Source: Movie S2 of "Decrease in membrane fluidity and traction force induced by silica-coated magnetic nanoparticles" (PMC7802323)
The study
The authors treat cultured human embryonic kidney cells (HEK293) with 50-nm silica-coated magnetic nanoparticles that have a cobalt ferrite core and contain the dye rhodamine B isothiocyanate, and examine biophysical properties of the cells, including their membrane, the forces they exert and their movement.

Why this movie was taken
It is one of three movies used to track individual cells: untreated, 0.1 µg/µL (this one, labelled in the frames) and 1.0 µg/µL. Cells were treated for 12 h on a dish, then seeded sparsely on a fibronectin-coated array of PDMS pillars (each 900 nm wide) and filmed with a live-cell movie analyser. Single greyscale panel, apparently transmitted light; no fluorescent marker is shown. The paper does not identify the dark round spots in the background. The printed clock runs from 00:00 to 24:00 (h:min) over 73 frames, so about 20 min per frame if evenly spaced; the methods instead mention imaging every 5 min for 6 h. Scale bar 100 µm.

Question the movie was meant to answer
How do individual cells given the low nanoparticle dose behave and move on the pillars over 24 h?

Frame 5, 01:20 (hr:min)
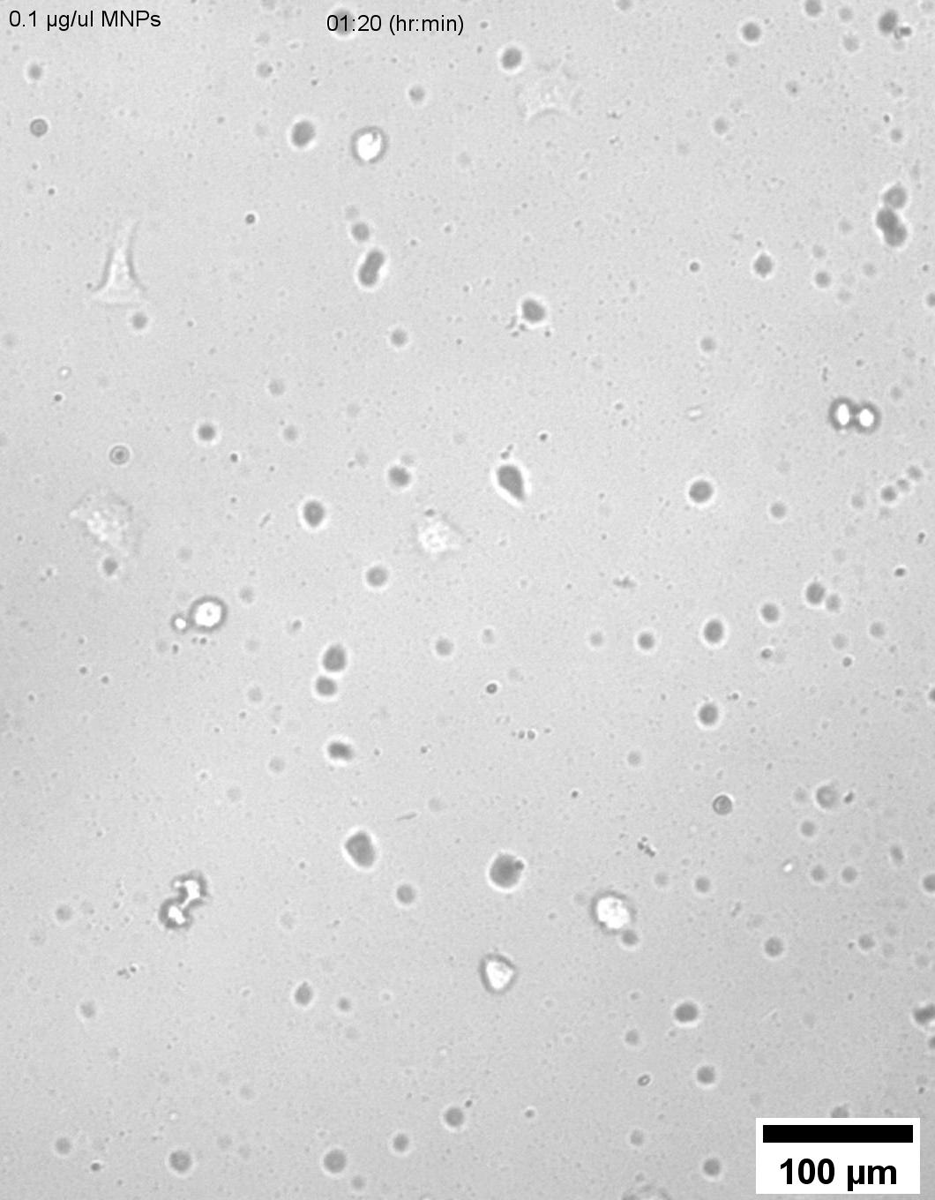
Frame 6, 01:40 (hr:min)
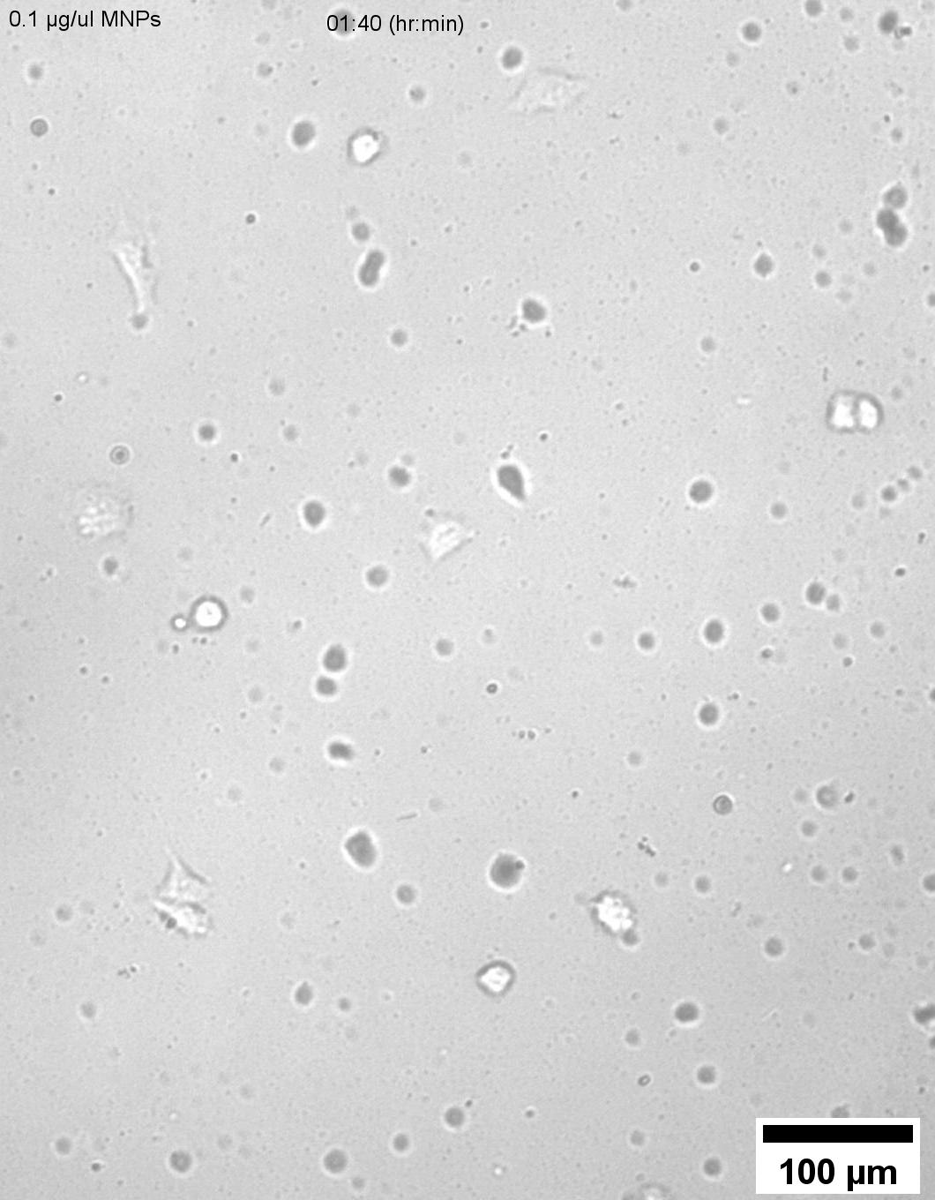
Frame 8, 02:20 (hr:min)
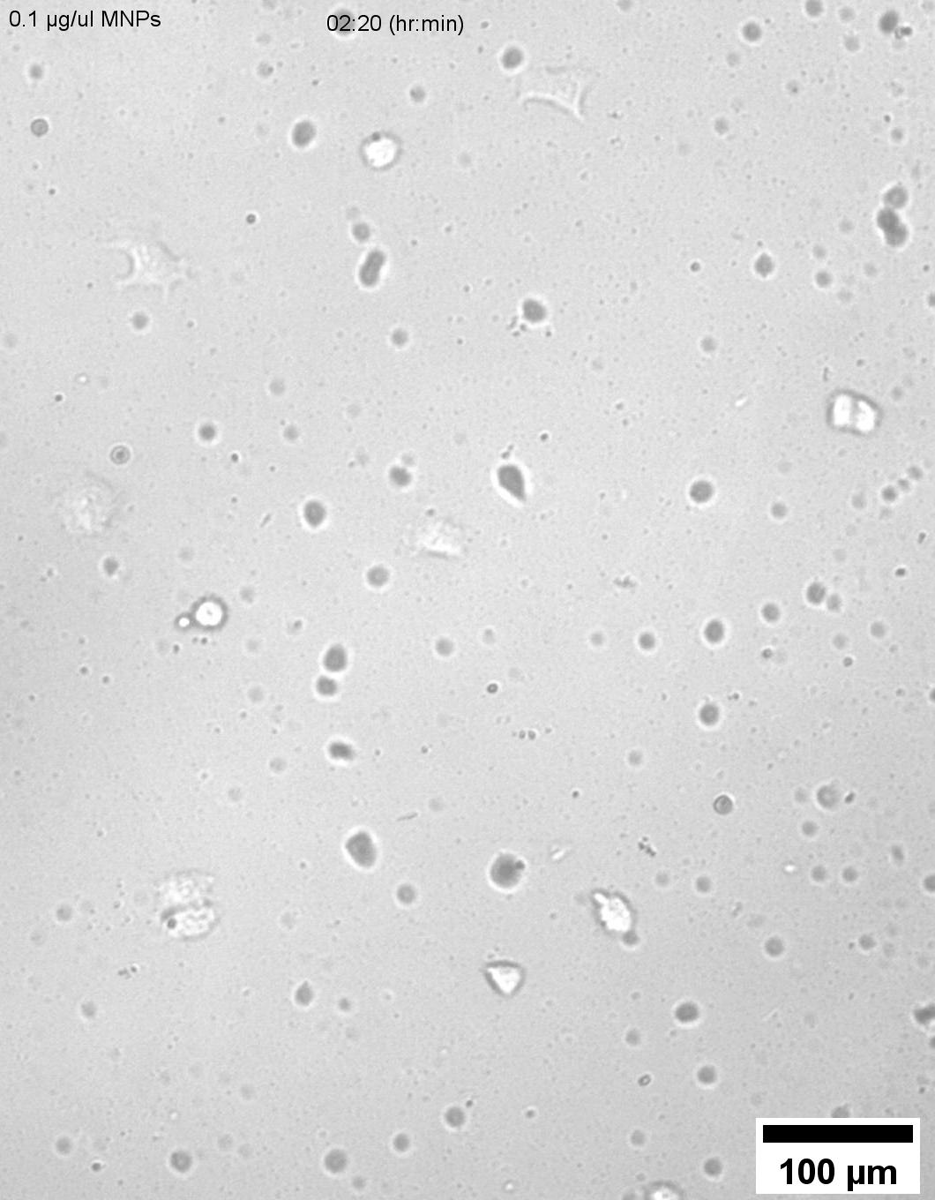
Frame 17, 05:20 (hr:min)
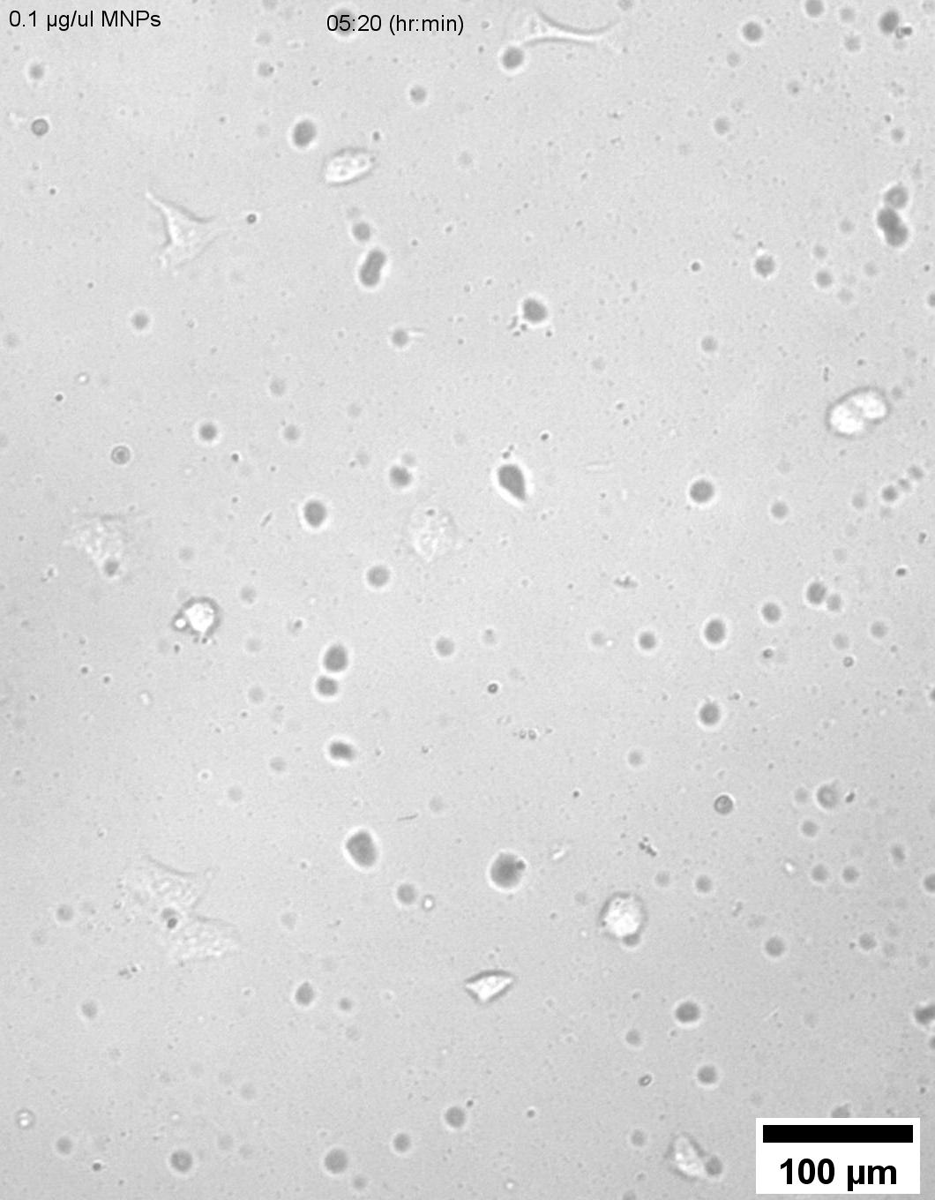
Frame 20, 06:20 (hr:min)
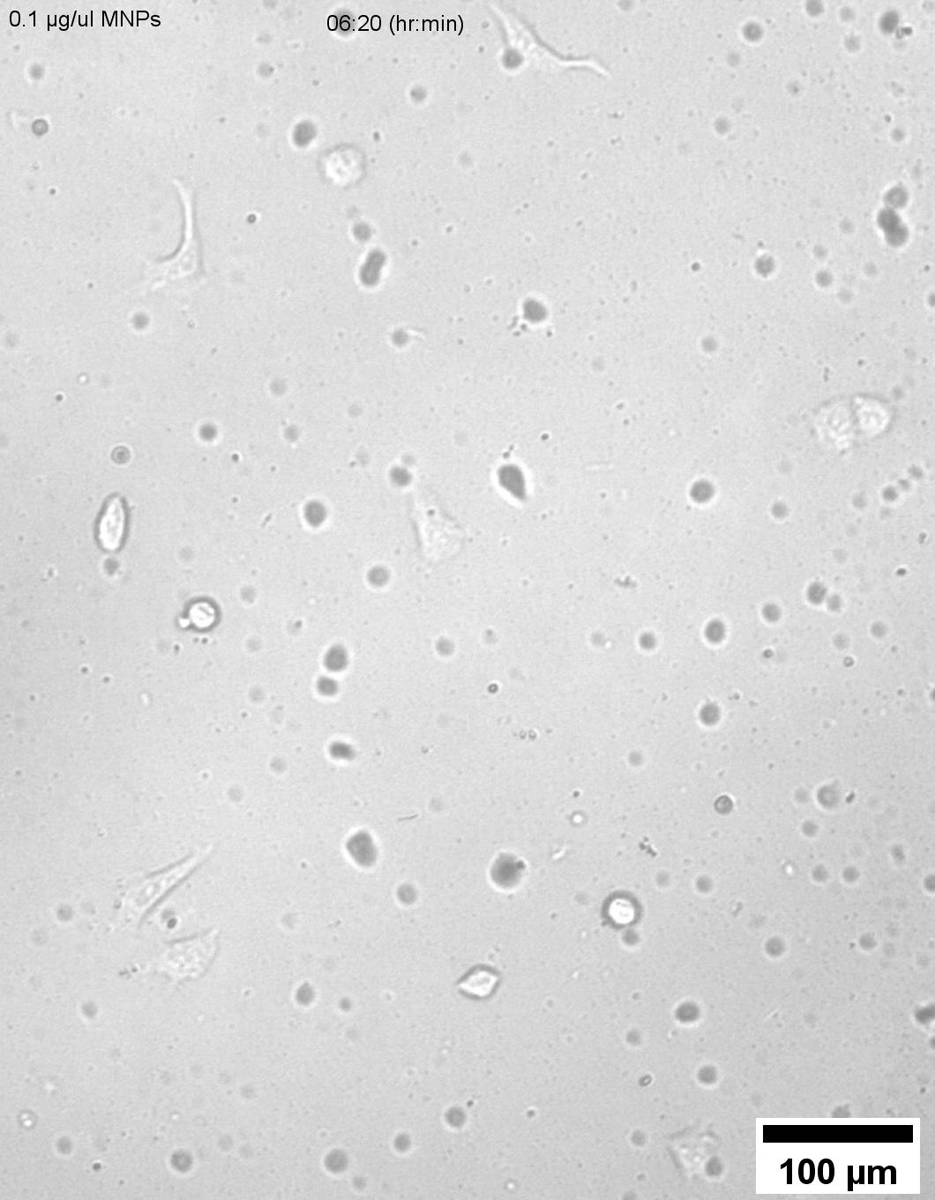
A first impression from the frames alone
A cell divides without ever being seen to spread, and its daughters take over four hours to flatten. Seen: the far-right cell is round from the first frame and two-lobed at 01:20. Its daughters remain refractile until about 05:40. The lower-left mother had spread before rounding, and her daughters flattened within 20 min of the same clock time. The satellite-associated mother also never fully spread, and her daughters were slow too. Inference: a mother that spreads before mitosis may leave retraction fibres or residual adhesions that let daughters re-grip quickly, while daughters of a never-spread mother must begin adhesion from nothing. The link rests on two slow pairs and could instead reflect incomplete recovery from plating. This pair later migrates and divides again, so the delay did not mark permanent damage.

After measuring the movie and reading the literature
Daughters of unspread cells often flatten slowly
One cell divided while still round and its daughters stayed round for about four hours; across the divisions I scored, 3 of 4 pairs from unspread mothers were slow, but one untreated mother that stayed round for nine hours gave daughters that flattened in 40 minutes, so not having spread does not by itself make daughters slow.

What is seen. The far-right cell is round when filming starts, divides at 01:20, and its daughters stay a compact bright doublet until 05:20, flattening at 05:40. Their dark refraction halo stays near 900 pixels, then falls to about 260 by 06:00.

Does it generalise? I scored 15 divisions by eye, not blind and not exhaustively. When the mother had been flat, 9 of 10 pairs spread within 20-60 min; the exception was an S3 pair that stayed compact for over an hour. When the mother had not been seen flat, only 1 of 4 pairs was fast. The slow three are the far-right cell, the satellite-associated cell and a small untreated cell. A weakly spread mother gave an intermediate pair. So the reader's association is present, in a small and hand-picked set.

It is not a strict rule. An untreated mother stayed round for nine hours, divided at 09:20, and her daughters were flat 40 min later (halo 743, 522, 200, 21). That was one of the reader's own refuting outcomes, though one cell does not exclude a partial effect, since she may have built adhesions invisible here.

The cause is untested. No adhesion marker, seeding time or shake-off experiment is available. Unspread mothers are also the slow spreaders, so the comparison is confounded. Two untreated cells that did not divide stayed round for over six hours before flattening, so a lag of hours needs neither division nor particles. I favour variable recovery after seeding, at about 45%: the far-right cell appears to be in metaphase in the first frames, a stage when cells cannot spread (PMC10104879), and its daughters flattened about when slow interphase cells did. Six of eight initially round or weakly spread cells fit. The satellite and small untreated cells do not, and suggest intrinsically weak adhesion instead. An untreated pair that was a compact bright doublet for six hours without a clear division shows that appearance alone is not diagnostic.

In print. The source paper uses the movies for distance and speed; Figs 2 and 3 and the supplement search show no divisions or spreading lag. Respreading along retraction fibres is established (PMC7614879). Most MSC daughters formed in suspension separate within 30-60 min of adhesion (PMC12191188), against an obligatory delay. What remains is a small comparison and a caution: tracking in the first hours mixes spread cells with cells that have not yet spread.

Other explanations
1. Intrinsically weak adhesion or poor health, passed to daughters (25%). For: the satellite and small S1 cells were slow before and after division. Against: the first reader and the overview frames show the far-right daughters later spreading and migrating.
2. Reader's model: no residual adhesions or retraction fibres (20% as a main cause). For: the association itself, 9 of 10 against 1 of 4; the general mechanism is published. Against: the S1 mother never seen to spread gave daughters flat in 40 min, 1 of 4, which breaks a strict rule. It is not decisive, since that cell may have built hidden adhesions in 9 h, and the set is confounded: unspread mothers are also the slow spreaders.
3. Cohesive doublet (8%). For: an untreated pair that had been flat was a compact bright doublet for about 6 h without a clear division. Against: a late division there is not excluded.
4. Nanoparticle effect (2%). Against: 5 of 5 scored spread mothers at this dose gave fast daughters, and long round phases occur untreated. The slow S3 pair at high dose is the one measurement in favour.

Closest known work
Nearest: PMC7614879 (opened): daughters respread along retraction fibres into the mother's footprint, stated as established by earlier work. Same: the reader's mechanism. Differs: MCF10A, spread mothers. Left as new: only a small comparison of spread and unspread mothers just after seeding.
PMC12191188 (opened): MSCs that went through mitosis in suspension; 75.3% migrated apart within 30-60 min of adhesion. It argues against an obligatory multi-hour delay; different cells, synchronised with nocodazole.
PMC5823655 (opened): shaken-off mitotic fibroblasts replated after 3 h in suspension; abscission delayed (around 60% within 9 h). Reads abscission, not flattening.
PMC10104879 (opened in part): mitotic cells bind matrix transiently and cannot spread; explains why a cell plated in mitosis stays round until exit, but I found no timing of daughters.
PMC7930019 (abstract only): HEK spreading on fibronectin depends on Piezo1, with some non-spreading cells.

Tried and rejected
Bright-fraction segmentation failed in the main movie because whites clip near the background; replaced by dark-halo area, which does register visible flattening in the fast left and lower-left pairs. The S1 doublet already two-lobed at frame 1 was dropped because its mother was never seen; it flattened by about frames 5-8, and if counted as an unspread mother it would be a second, intermediate case (at least 80-140 min). In S3 an apparent division at (240,930) is two cells meeting. My first draft called the reader's model unsupported; counting the divisions showed the association does hold in 3 of 4 unspread mothers, so that was withdrawn.

